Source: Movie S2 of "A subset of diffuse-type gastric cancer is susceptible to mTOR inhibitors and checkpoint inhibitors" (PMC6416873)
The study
The authors grow human diffuse-type gastric cancers as patient-derived xenografts in mice, put the dissociated xenograft cells into primary culture, characterise them and search for drugs that suppress their growth.

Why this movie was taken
It is part of the basic description of how the cultured cells look and behave. It shows HGC-18 cells, a human line from a mixed-type gastric cancer (diffuse and glandular components together), in a culture kept for weeks. Companion movies show other gastric cancer cells. No drug treatment or fluorescent marker is mentioned for this movie. The related still images are phase contrast; the green colour is not explained and is probably from the illumination or camera, not a label. Single panel, 320 by 240 pixels, 103 frames. The frame interval, playback speed and exact culture day are not stated, and no clock or scale bar is visible in the frames; the caption refers to a still figure for scale.

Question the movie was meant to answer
How are the HGC-18 cells arranged in long-term culture, and do they, singly or in groups, move during the recording?

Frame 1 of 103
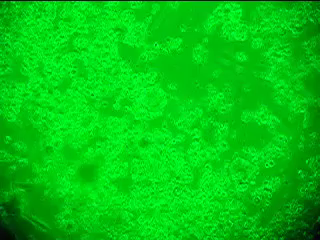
HGC-18 cells come from a human gastric cancer that mixes diffuse and glandular components, so this culture may hold two tendencies at once. In gastric epithelium and glandular tumours, E-cadherin junctions hold cells together in sheets and acini, whereas diffuse-type cells often lose that adhesion and scatter as rounded single cells. After weeks in culture, the balance between cell–cell adhesion, grip on the dish and proliferation decides whether cells spread, pile up or float. The movie asks which arrangement HGC-18 adopts, and whether cells or groups move.

At the start, the cells have built up a crowded population of small, rounded, refractile bodies, packed into broad, irregular aggregates that merge across much of the field. Cell-poor gaps separate them, and in the largest gap lie compact islands of probably a few to dozens of cells, along with a few apparent singles. Few cells look flattened, and some clusters are blurred beside sharper ones, so the population probably occupies several depths, with some groups loosely attached or suspended. Clustering suggests that cells still cohere, though crowding or trapping by debris or mucus could also hold them together. No gland lumen can be resolved, and one frame cannot show motility or viability.

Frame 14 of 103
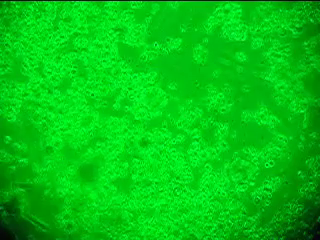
The HGC-18 population holds its arrangement over this stretch: the large aggregates keep their outlines, the islands in the cell-poor gap stay in place, and no cell can be followed leaving or joining a group. A pair of rounded cells beside the aggregates, outlined clearly enough to track, also keeps its spacing and position. Any shimmer within the packed masses is no larger than frame-to-frame image noise, so it cannot be read as cell movement.

This stability weakens my earlier suggestion that some groups are suspended, because freely floating clusters would probably drift or rotate with the medium. Blurred groups may instead sit on top of other cells or be tethered by weak adhesion, mucus or debris, or they may simply have settled. Since the frame interval is unknown, slow crawling could still be missed if only seconds have passed, and stillness says nothing about whether the cells are alive.

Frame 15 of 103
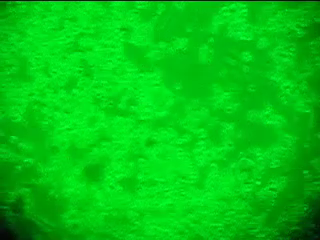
The HGC-18 cells show no movement of their own in this step. The large aggregates, the islands in the cell-poor gap and a blurred dark patch beside the aggregates all shift the same way by about 2% of the field and keep their spacing. Such a uniform jump, with smearing along its direction, points to the dish being moved rather than to collective migration, in which groups would be expected to differ in speed or direction.

The common shift fits aggregates and islands that are settled or tethered to the dish, since loose clusters might lag or sway as the medium is disturbed. The blur is too strong to exclude small lags, or to judge the rims of single cells.

The smear within one exposure also suggests live video, probably with short gaps between frames. The stillness noted earlier may therefore cover only seconds, too short to rule out crawling, which in epithelial cells typically takes minutes to hours to become obvious.

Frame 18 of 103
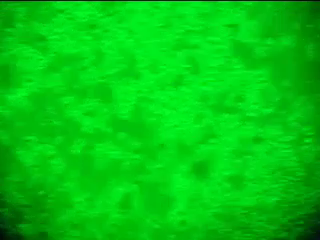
The HGC-18 aggregates keep their relative arrangement while the whole culture is carried about a third of the field sideways. The blurred dark patch, the notch-shaped gap and the edge of the large cell-poor area all travel together, with no visible lag. This continues the displacement that began at the last note and confirms a move to a neighbouring region, not migration: cells crawling independently would not stay in register over such a distance.

Keeping formation fits groups held to the dish or to one another, but it is a weak test of attachment, because settled clusters and the medium can be carried along with the vessel. Smearing hides small lags and cell borders.

The newly exposed region also holds broad, merging aggregates broken by cell-poor gaps, so this patchy crowding extends beyond the first field. Patchiness probably reflects local growth and cohesion, although uneven seeding or partial detachment could produce it too.

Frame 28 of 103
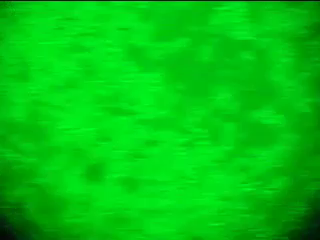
Most HGC-18 groups stop with the culture when it comes briefly to rest, but not all are held equally firmly. During this pause a dense carpet of small, rounded, refractile cells occupies one side of the field and breaks up into small islands and apparent single cells on the other. Most of the carpet keeps its place to within a small fraction of a cell. One group among the islands, however, rocks back and forth by most of a cell diameter, and a patch within the carpet stirs more faintly, while their surroundings stay still.

Cells crawling on the dish would not reverse direction from frame to frame. The rocking group is probably tethered at one side and pushed by medium still moving after the stop; shaken culture dishes are known to carry a wave of medium over the cells (PMC3281062). The quiet groups are likely adherent, or held by neighbours or mucus, although firm settling remains possible.

The culture then travels back the opposite way by about 40% of the field, in register, so this is again handling rather than migration. A broad cell-poor area with islands returns, probably the one seen at the start. The pause is too short to rule out crawling.

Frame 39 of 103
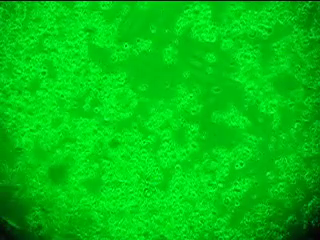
Several HGC-18 clumps sway back and forth after the culture stops, while the cells around them stay still. After a last shared shift of about a tenth of the field, a lumpy patch of cells between the carpet and a touching, bright-rimmed doublet swings by most of a cell diameter, reverses, and swings again about every three frames. A second patch within the carpet, near the blurred dark patch, swings with it. Meanwhile the doublet, the compact island and the oval single cell in the gap hold their places to within about a tenth of a cell diameter.

This separates two kinds of attachment. The doublet and the oval cell are probably adherent or firmly settled, whereas the swaying clumps are held at one part and free at another, as strands or flaps standing up into the medium would be. They swing together, although far apart, so medium sloshing in the dish is a more likely driver than the cells' own motility. No swaying clump breaks free, so cell–cell adhesion or mucus withstands the pull.

Faint, elongated, oblique shapes lie among the islands. They could be thin, spread cells, mouse stromal carry-over, scratches or out-of-focus material. Slow crawling remains untested.

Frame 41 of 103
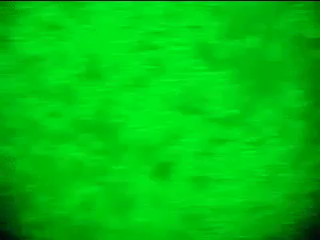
The HGC-18 cells are again being carried with their culture, not migrating. The notch at the edge of the large gap, the islands within it and the dark out-of-focus patch all travel the same way by about a third of the field, with the second step more than twice the first. Crawling cells would not speed up together while keeping their spacing, so the vessel or stage is moving.

The islands stay in register with the larger aggregates as the move gathers speed. This fits attachment or firm settling, but adds little to the sharper test at the last stop, because the smear could hide a small lag and erases single cells and the faint elongated shapes. The region coming into view again has broad cell-rich areas broken by gaps, so the patchy crowding continues there, though its cell shapes and contacts cannot yet be judged.

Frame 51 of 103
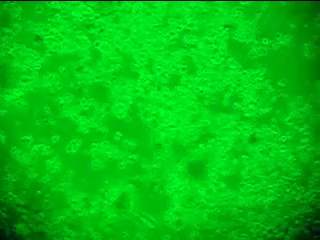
The HGC-18 clumps sway again at this second resting view, and the movement is once more local. The culture travels about another tenth of the field and halts. A patch of the carpet beside the blurred dark patch then swings by about a cell diameter each way of its rest position at first and by less afterwards, turning back about every three frames. A group near the islands swings at least as far, and a broader band of carpet stirs gently in step. Neighbouring carpet shifts by only about a tenth of a cell.

The carpet patch is the same one that swayed at the last stop, so looseness belongs to particular places in the culture. Part of the cell mass is probably raised from the plastic and anchored at its base, where moving medium can bend it and elastic cohesion, or the returning flow, brings it back.

The sharp view shows many small, rounded, refractile cells crowded side by side, without the smooth, flattened look of a well-spread epithelial sheet. They probably hold to neighbours more than they spread on plastic, though no lumen is resolved.

At the end everything shifts back slightly, together and smeared, so handling is resuming. The rest is too short to exclude crawling.

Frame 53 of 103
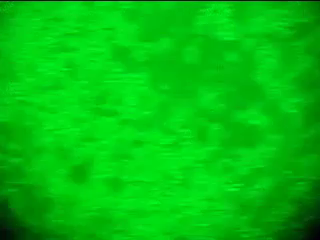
The HGC-18 cells are still being carried with their culture, not migrating. The dark out-of-focus patch and the notch in the edge of the carpet both move the same way by over a third of the field, with the second step somewhat larger than the first, and their spacing is unchanged. This continues the return shift that began at the last note.

The move brings back a broad cell-poor area holding separate islands, with cell-rich ground beyond it. The notch and dark patch beside it suggest it is the gap seen before. If so, the islands have stayed within it through repeated handling, which fits attachment to the dish or firm settling better than free suspension. Blur prevents matching islands one by one, so a small displacement or a lost single cell would go unnoticed. Cell contacts and slow crawling cannot be judged here.

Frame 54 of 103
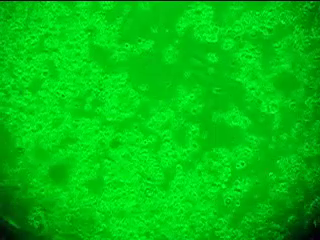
The HGC-18 cells come into a sharp view as the carrying slows. Islands and blurred dark patches all shift the same way by only about 6% of the field, far less than the previous steps, and keep their spacing, so this is still handling rather than migration.

The sharpness supports the suspicion that this is the earlier gap: compact islands, an oval single body and faint oblique streaks lie together in it again. The islands, and apparently even the single cell, have probably kept their places through the travel, which favours adhesion to the dish over free suspension, though firm settling is not excluded.

The islands have lumpy margins in which rounded cells can be made out, so the cells probably cohere without compacting into smooth-edged, gland-like balls; no lumen is resolved. A few larger, bright-rimmed cells beside the carpet could be loosely attached, dividing or dying. One frame at near-rest cannot show whether the clumps that swayed at earlier stops are swaying again.

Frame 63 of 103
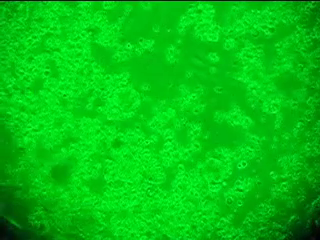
The HGC-18 clumps sway throughout this rest, around cells that do not move with them. The patch between the carpet and the touching, bright-rimmed doublet swings obliquely by about a cell diameter and reverses about every three frames. The carpet patch near the blurred dark area swings in step with it, and a rounded lobe at the carpet edge follows with a smaller swing. These are the places that swayed at the earlier stops, so their looseness is a lasting property of the culture's build.

The doublet is the useful control. It lies right beside the swaying patch, yet keeps its contact and orientation and shifts by only a small fraction of a cell, as does the oval single cell in the gap. They are probably attached to the dish or firmly settled, whereas the patch is likely a cohesive clump anchored at one side and free to bend in sloshing medium. The doublet may be recent daughters or simply cells stuck together; none divides, blebs or detaches here.

At the end all cells begin to shift together, as handling resumes. No crawling is detectable over what are probably seconds.

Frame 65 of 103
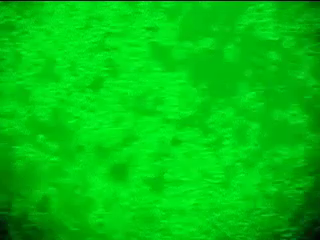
The HGC-18 cells are being carried with their culture again, ending the rest before any slow crawling could be tested. The notch in the carpet edge, the separate islands in the gap and the dark out-of-focus patch all travel the same way by about 18% of the field, in two similar steps, and keep their spacing. Cells migrating on their own would not set off together at one speed, so this is handling.

The islands start moving with the carpet and show no obvious lag, which fits adhesion to the dish or firm settling. The test is weaker than the preceding rest, because smearing hides small sways and erases the rims of the touching pair beside the carpet, whose fate cannot be read here.

The ground now entering view is also cell-rich and broken by gaps, with at least one brighter clump, so the patchy crowding probably continues there. Its cell contacts cannot be judged yet.

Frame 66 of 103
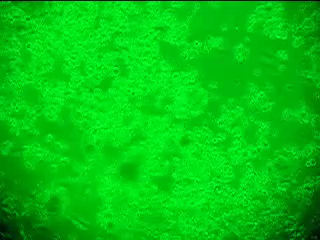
The HGC-18 cells come back into sharp view as the carrying slows, and their arrangement looks unchanged by the latest handling. The islands, the oval single cell in the gap and the dark out-of-focus patch all shift the same way by only about 3% of the field, against about 18% over the last two steps, so this is still not migration.

The sharper view supplies what the smear hid: a touching, bright-rimmed doublet beside the carpet, very probably the pair followed earlier, is still in contact. Staying together through the move means their bond, or their hold on the dish, withstands this mild disturbance. It does not show whether junctions such as E-cadherin, sticky mucus or a recent division joins them.

The carpet again resolves into crowded, rounded cells with ragged edges and no visible lumen. The faint oblique streaks reappear among the islands, keeping place with them, but remain unidentified. One near-rest frame cannot test crawling.

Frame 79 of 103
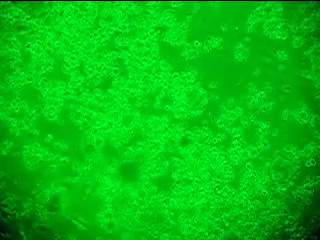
The HGC-18 clumps swing and then gradually settle through this rest, giving the clearest view yet of tethered groups moving in the medium. The patch between the carpet and the doublet first swings through more than a cell diameter, then about four-fifths, two-thirds and less than half of one in successive cycles of about three frames. The carpet patch near the blurred dark area follows almost exactly the same course. The lobe at the carpet edge sways less and the deeper carpet hardly at all, so the movement grows from held regions toward free ones.

The doublet beside the swaying patch and the oval cell in the gap stay within a small fraction of a cell, so neither the dish nor a focus change explains it. A swing that follows handling, dies away and is shared by distant clumps is best explained by sloshing medium bending cohesive clumps anchored at one end. Beating cilia or crawling would not be expected to fade together in this way. The clumps keep their places and shed no visible cells, so their cohesion withstands the flow.

No followable cell spreads or divides. Crawling over minutes to hours remains untested.

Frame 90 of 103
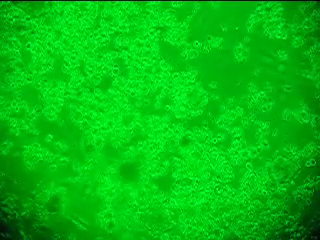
The HGC-18 clumps come almost to rest. The patch between the carpet and the touching doublet, and the carpet patch that swung with it, still move at the start of this stretch, but by less than a third of a cell diameter, and by the end the remaining movement is barely detectable. Each swing is smaller than the one before, and the clumps settle where they were, without travelling across the dish.

This decay is what passive, tethered groups should do as the medium calms. A clump turning by its own actomyosin, or driven by cilia, would have no reason to stop when the disturbance ends. The changing curved outlines in the patch therefore probably show its cells tilting slightly in the last of the flow, not rotation.

The carpet edge, the islands, the doublet and the oval single cell hold their places and spacing. No cell visibly spreads, divides or leaves its group.

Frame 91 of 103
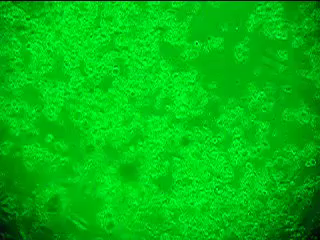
The HGC-18 cells do not visibly move in this step. The carpet edge, the compact islands, the oval single cell in the gap and the touching doublet all keep their positions and spacing, and the clumps that swayed earlier in the rest are now still too.

Fine detail is redrawn almost everywhere at once, in packed carpet and islands alike, while outlines stay put. Cells rounding up, spreading or dying would not change together across separate groups within one frame, so this is most likely a video-compression refresh, not a shared cell response.

The curved outlines of the clump between carpet and doublet soften here as well, no more tellingly than the texture elsewhere, so this change should not be taken as renewed swaying.

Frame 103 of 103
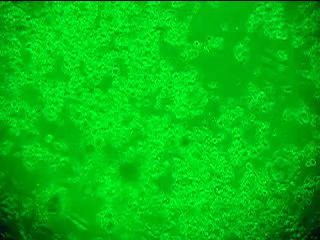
The HGC-18 cells finish the recording at rest: crowded into a carpet of rounded cells, with islands and a few singles in the gaps. The clumps that swung after the handling now hold their places as well, with no more than about a tenth of a cell diameter of residual stir, and small changes in the outline of the patch beside the doublet bring no displacement. With the medium probably calm again, nothing moves by itself at this time scale.

Stillness before the handling, swaying after each stop and stillness again make the swaying a passive response. It also shows how the culture is built: some cells and groups are firmly attached or settled, while other groups cohere into clumps or strands anchored at one part and free to bend. The culture's cohesion survives this disturbance, since the carpet edge, the islands, the oval single cell and the doublet all lie in the arrangement they had at the start.

No followable cell spreads, divides or changes group, and no glands are resolved. Slow crawling remains untested because the frame interval is unknown.

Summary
HGC-18 cells grow here as a cohesive, crowded population. Small, rounded, refractile cells pack into a broad carpet with ragged edges, while compact islands, doublets and a few singles occupy the gaps. E-cadherin junctions, mucus or incomplete separation after division could hold them together; the movie cannot tell which.

The cells are still in frames 1–14. Handling then carries the culture back and forth in frames 15–66, with rests at about frames 20–25, 30–39, 43–50 and 55–62. At each rest some clumps sway while their neighbours stay put. After the last stop, two widely separated clumps first swing through about a cell diameter, in step, turning back about every three frames. The swing shrinks steadily and has almost gone by frame 90; frames 91–103 are still. Frames 1, 66 and 103 show the same region, offset by about 13% of the field, in the same arrangement, so the groups withstood the handling. No division, spreading or detachment is seen. Real times are unknown.

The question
HGC-18 cells form a patchy, crowded carpet with separate islands and few singles, best seen in frames 1 and 103; no gland lumen is resolved. The large displacements, smeared in frames 28 and 53, are handling. Groups do move within the culture, but apparently passively: clumps in the carpet and beside the doublet sway in frames 30–39, 55–62 and 67–79, while the doublet and the oval single cell next to them hardly move. The clumps are probably anchored at one part and free at another, bending in medium set sloshing by the handling. Companion movies of other gastric cancer cells, captioned as showing kelp-like structures, are handled the same way, and in at least two of them patches also sway after a stop. No cell or group is seen to crawl. Crawling over minutes to hours is untested because the interval is unknown.

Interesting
1. Distant clumps swing in step and fade together. Sloshing medium is the likely driver, because cells moving themselves would not be expected to start and stop with the handling. I am confident that the sway is real and follows handling, less so about the anchor. Side views or focal stacks, with a measured push of medium, would show the base, the free end and the stiffness.

2. Only some places sway, and the same ones do so at successive stops; the sway grades from nearly still carpet through a carpet-edge lobe to the loosest clumps. This suggests strands or flaps that have grown or lifted up from the dish, held mainly by neighbours. Confidence is moderate. E-cadherin, integrin and mucin staining, with calcium removal or mucolytic treatment, would test what holds them.

3. Cells stay rounded and crowded after weeks in culture, apparently favouring neighbours over spreading on plastic. This could mean strong cohesion or weak integrin adhesion, but also poor health. I am fairly sure of the shape, not the cause. A viability dye and laminin- or collagen-coated dishes would help.

